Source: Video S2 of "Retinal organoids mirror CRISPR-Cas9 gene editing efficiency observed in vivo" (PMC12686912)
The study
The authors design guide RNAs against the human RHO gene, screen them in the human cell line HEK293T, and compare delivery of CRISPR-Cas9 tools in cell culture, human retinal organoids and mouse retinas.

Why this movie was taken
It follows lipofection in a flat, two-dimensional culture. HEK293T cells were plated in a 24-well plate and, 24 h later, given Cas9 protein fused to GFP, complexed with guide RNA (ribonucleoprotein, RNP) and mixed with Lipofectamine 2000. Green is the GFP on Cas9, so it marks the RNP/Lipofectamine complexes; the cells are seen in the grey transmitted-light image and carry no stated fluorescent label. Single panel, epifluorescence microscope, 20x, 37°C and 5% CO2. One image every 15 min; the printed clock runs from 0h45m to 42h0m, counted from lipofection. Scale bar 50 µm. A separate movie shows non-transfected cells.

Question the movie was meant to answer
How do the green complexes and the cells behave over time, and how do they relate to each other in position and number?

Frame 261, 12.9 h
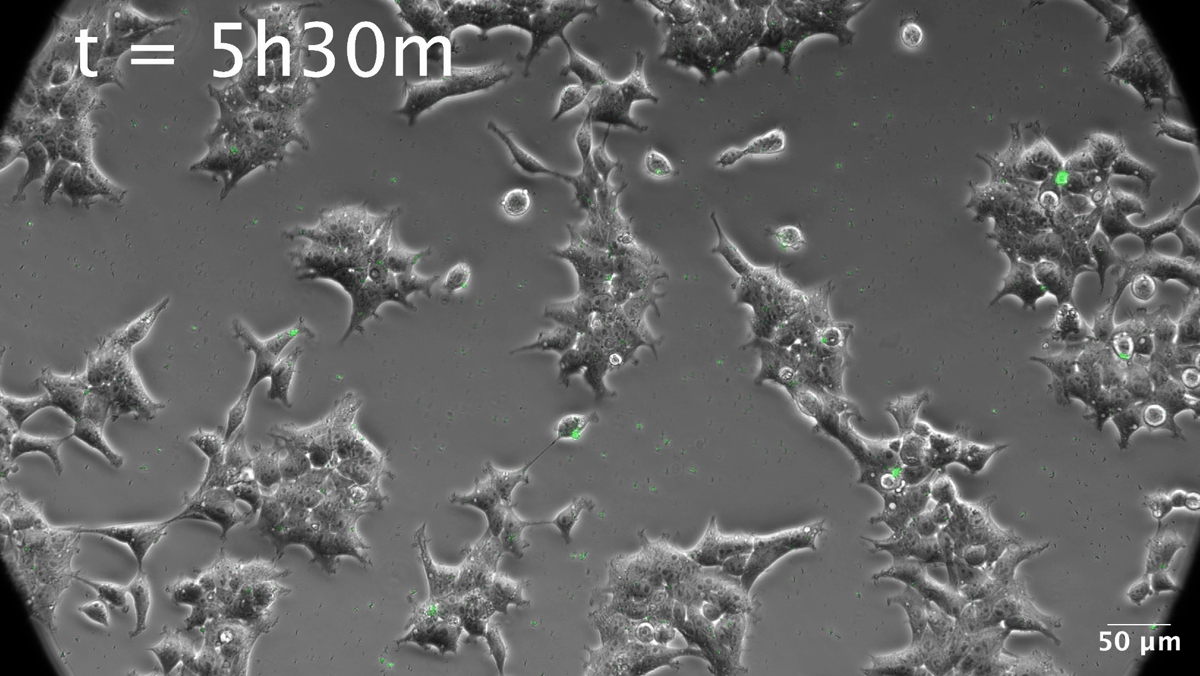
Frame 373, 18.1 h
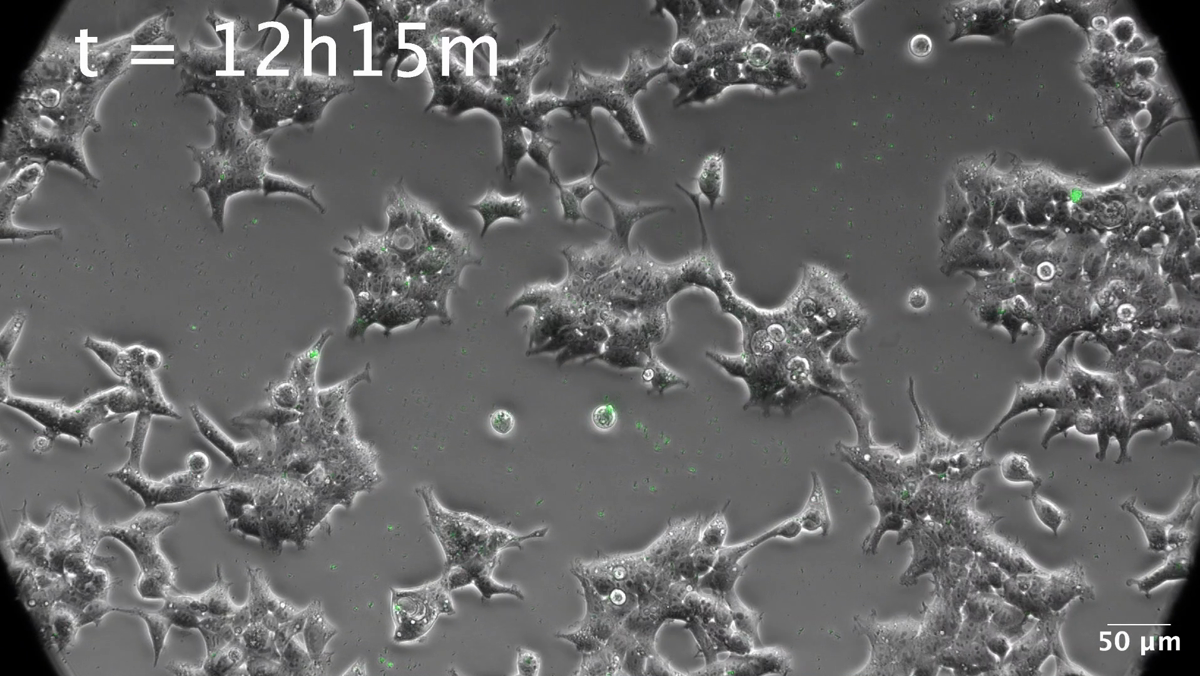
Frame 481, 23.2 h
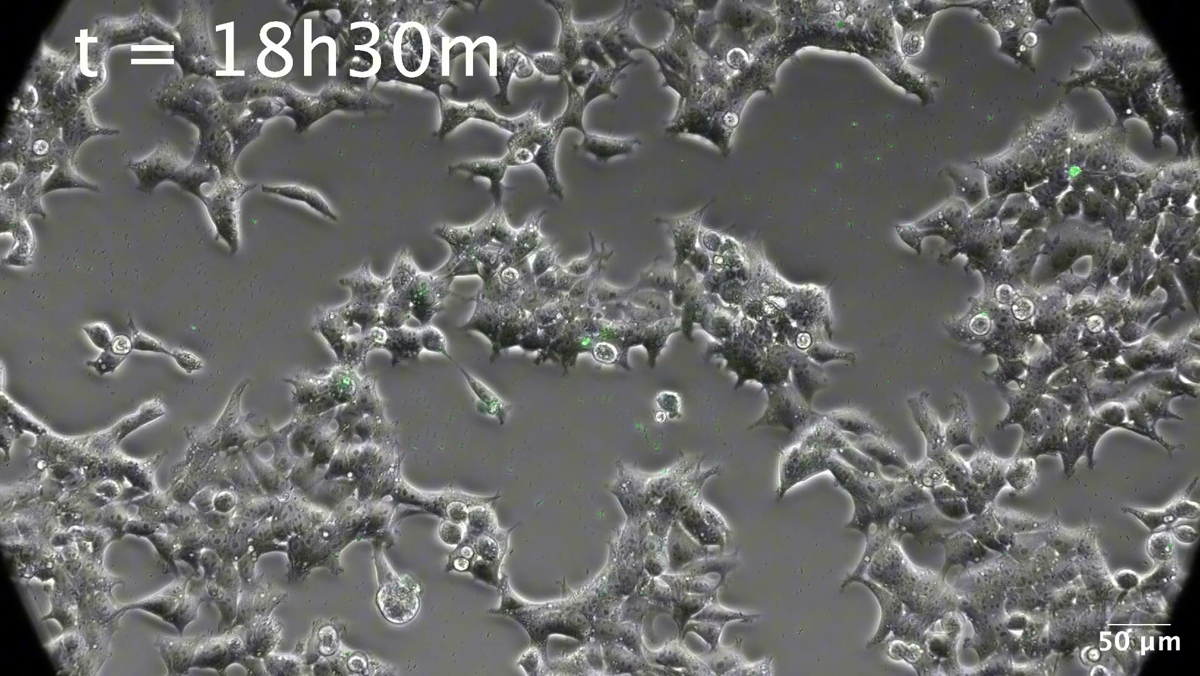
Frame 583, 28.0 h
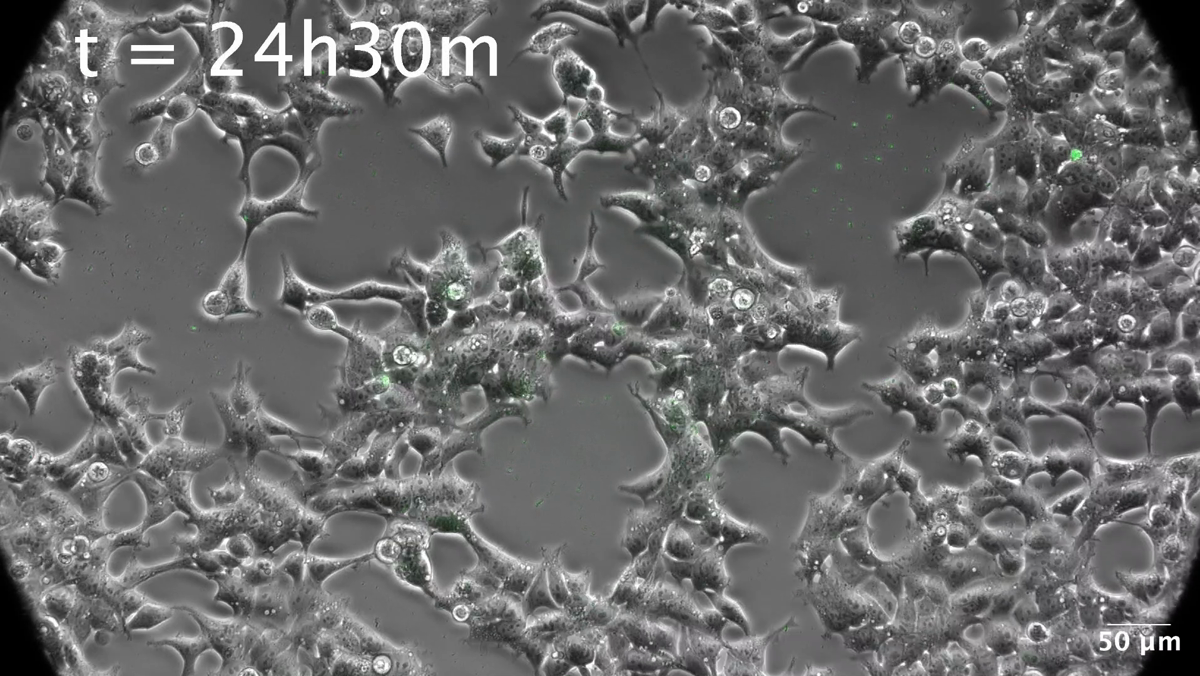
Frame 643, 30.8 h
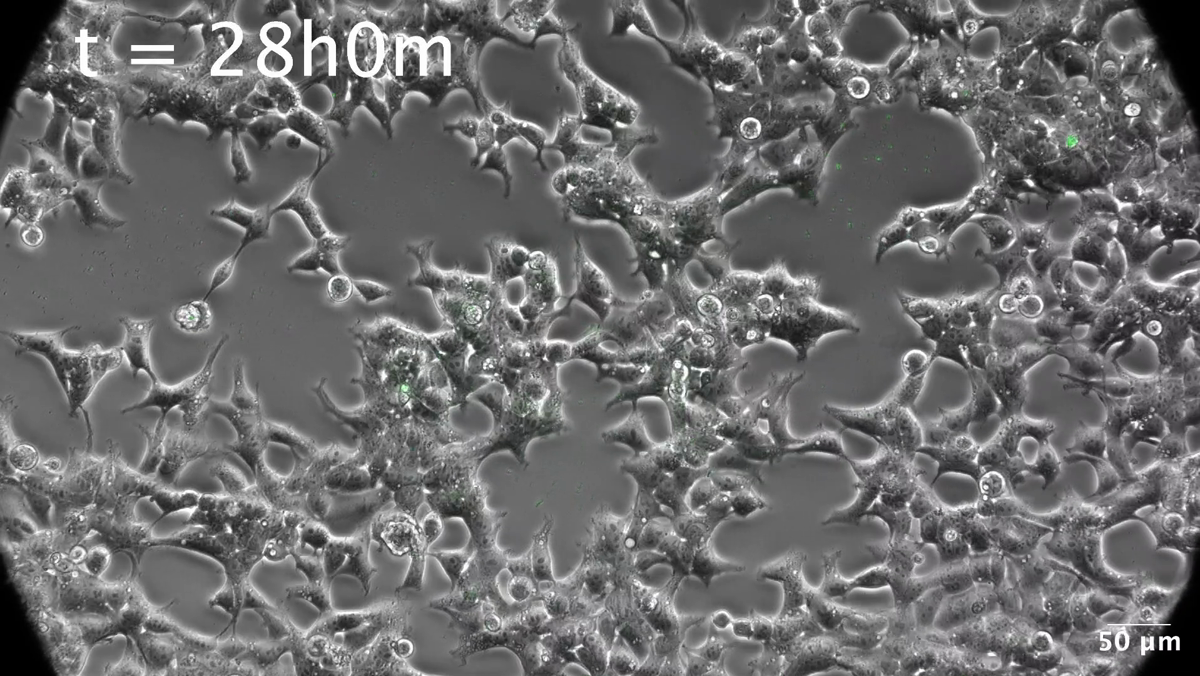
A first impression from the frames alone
A cell collapses, leaves GFP-positive residue, and another cell picks up its cargo. One isolated round cell collapses between 13h45 and 14h0 into a small GFP-positive remnant. By 17h30 to 18h15 a thin cell reaches that place and carries GFP at its end. It then rounds, and rejoins the colony with its puncta by about 22h30. This suggests secondary delivery from a lost cell to a neighbour, possibly by efferocytosis-like uptake. Whether the Cas9 is internalised, intact or active is unknown.

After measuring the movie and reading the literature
Living cell takes up with dead neighbour's Cas9-GFP
In one lipofected culture, a lone cell burst and left a green-speckled remnant that stayed put for 3.5 hours until a neighbouring cell, already carrying green specks of its own, touched it and merged with it into one clump that later joined the colony; whether the remnant was eaten cannot be seen.

What cannot be tested comes first: no death dye, no optical sections, no editing readout. So "secondary delivery" and "efferocytosis" are untested, and the complete sequence is one event in one movie.

That event is real. Two lone cells lie below the central island at 12h15. The left, with green puncta, is a bright sphere at 13h45 and a flat ghost at 14h00. The ghost keeps granular green and stays within a few pixels for 3.5 h. From 16h00 a protrusion of the left island extends toward it and touches at 17h30. This cell already carries its own puncta, which partly meets the first reader's refuting condition. But its own visible green is 1,434-1,770, against 5,759-8,220 in the joint clump later, so its own load is not the whole story.

The amounts do not balance: the clump exceeds ghost plus recipient by about 1.1-1.6 times depending on threshold. Rounding, focus and compressed colour could cause that, and I use the numbers only to exclude the extreme case. The cell also remained over the site until about 22h00; ghost material is displaced by 19h15, but the place is shown empty only at 22h45, when the clump has moved to the colony.

Was it eaten? A separate green granular lump is at the cell edge in about 10 of 14 images, for attachment; about 4 of 14 lack it, and a vacuole with green vesicles appears on rejoining, for some ingestion (by eye). I leave internalisation at 0.45.

A second, looser case is the partner cell: it touches the island at 15h15, is a corpse in contact by 15h45, and has merged by 16h15, its aggregate remaining in the island. Here death and contact are not separated. The non-transfected movie has no GFP and could not test specificity.

The source text, Figure 1B, mmc1 and mmc4 describe free complexes being captured and presumed degraded, not dead-cell pick-up. Nearest opened paper: all 21 tissue lines tested engulf necrotic like cells. Killed quantum-dot cells passed label to under 5%, and apoptotic DNA can be transferred. What remains new is just the cargo.

Verdict: the sequence is confirmed, joining and carriage of the remnant is well supported for this cell, uptake is open, and functional delivery is unshown. A two-colour co-culture with sections, a surface-GFP quench and an editing reporter would decide.

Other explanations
A) True efferocytosis by the thin cell before it rejoins. For: tip goes to the ghost; 4 of 14 images without separate lump. Against: lump in about 10 of 14. 0.3.
B) Only the recipient's own green. For: own puncta before contact. Against: own 1,434-1,770 against 5,759-8,220 after. 0.05.
C) Ghost drifted or washed away. Against: fixed for 3.5 h, displaced only on contact. 0.03.
D) Ghost broke up or was left underneath the cell rather than carried. For: the cell sat on the spot until about 541, so the site could not be seen empty earlier. Against: upper lobe gone at 493 and site empty at 553 with the green patch moved to the colony. 0.1.
E) Autofluorescence or dead-cell signal. For: diffuse lobe greens only after death, total exceeds additivity. Against: puncta before collapse; a refractile corpse-like body nearby is not green. 0.15 for the diffuse lobe, 0.05 for the granules.
F) Attraction to the dead cell. One straight approach; cells also extend into gaps. Untested.
G) Recipient harmed by the load: detached and blebbed about 2-2.5 h, later spread; one case, no control. Alternatively the recipient was already sick. Cannot tell.

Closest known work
Nearest opened: PMC6695441 (by keyword): 21 of 21 normal tissue lines, kidney-derived included, engulf homotypic necrotic cells. Same: living cell takes a dead like cell. Differs: heat-killed dyed cells, z-stacks prove internalisation, no delivery cargo.
PMC3293847 (by keyword): debris of quantum-dot-loaded killed cells labelled under 5% of recipients; same question, other cargo; speaks for a minor route.
PMC2360754 (opened): DNA from apoptotic cells is functionally transferred to recipient cells; not Cas9 protein.
PMC10711006 (opened, keywords unmatched; abstract): lipofection induces apoptosis.
PMC7864402 and PMC7048928: abstracts only.
Left as new: only the cargo, lipofected Cas9-GFP RNP on a cell corpse, filmed once in full. None found in 9 searches.

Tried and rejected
Measurements against the reading: green not conserved, about 1.1-1.6 times the sum depending on threshold; my first recipient box was cut off, but outlining the whole cell changed little. The first draft said nothing was left at the old place by 493; in fact the cell lay over it until about 541, so emptiness is shown only at 553. No separate lump in about 4 of 14 images. Second event: collapse in contact, so order differs. Ghost green rise as RNP binding to exposed nucleus: rejected, codec-like steps. Frame 481 has a chroma artefact. Repeated images and the zoom insert (about 81-261) were excluded. Non-transfected movie cannot be a GFP control.

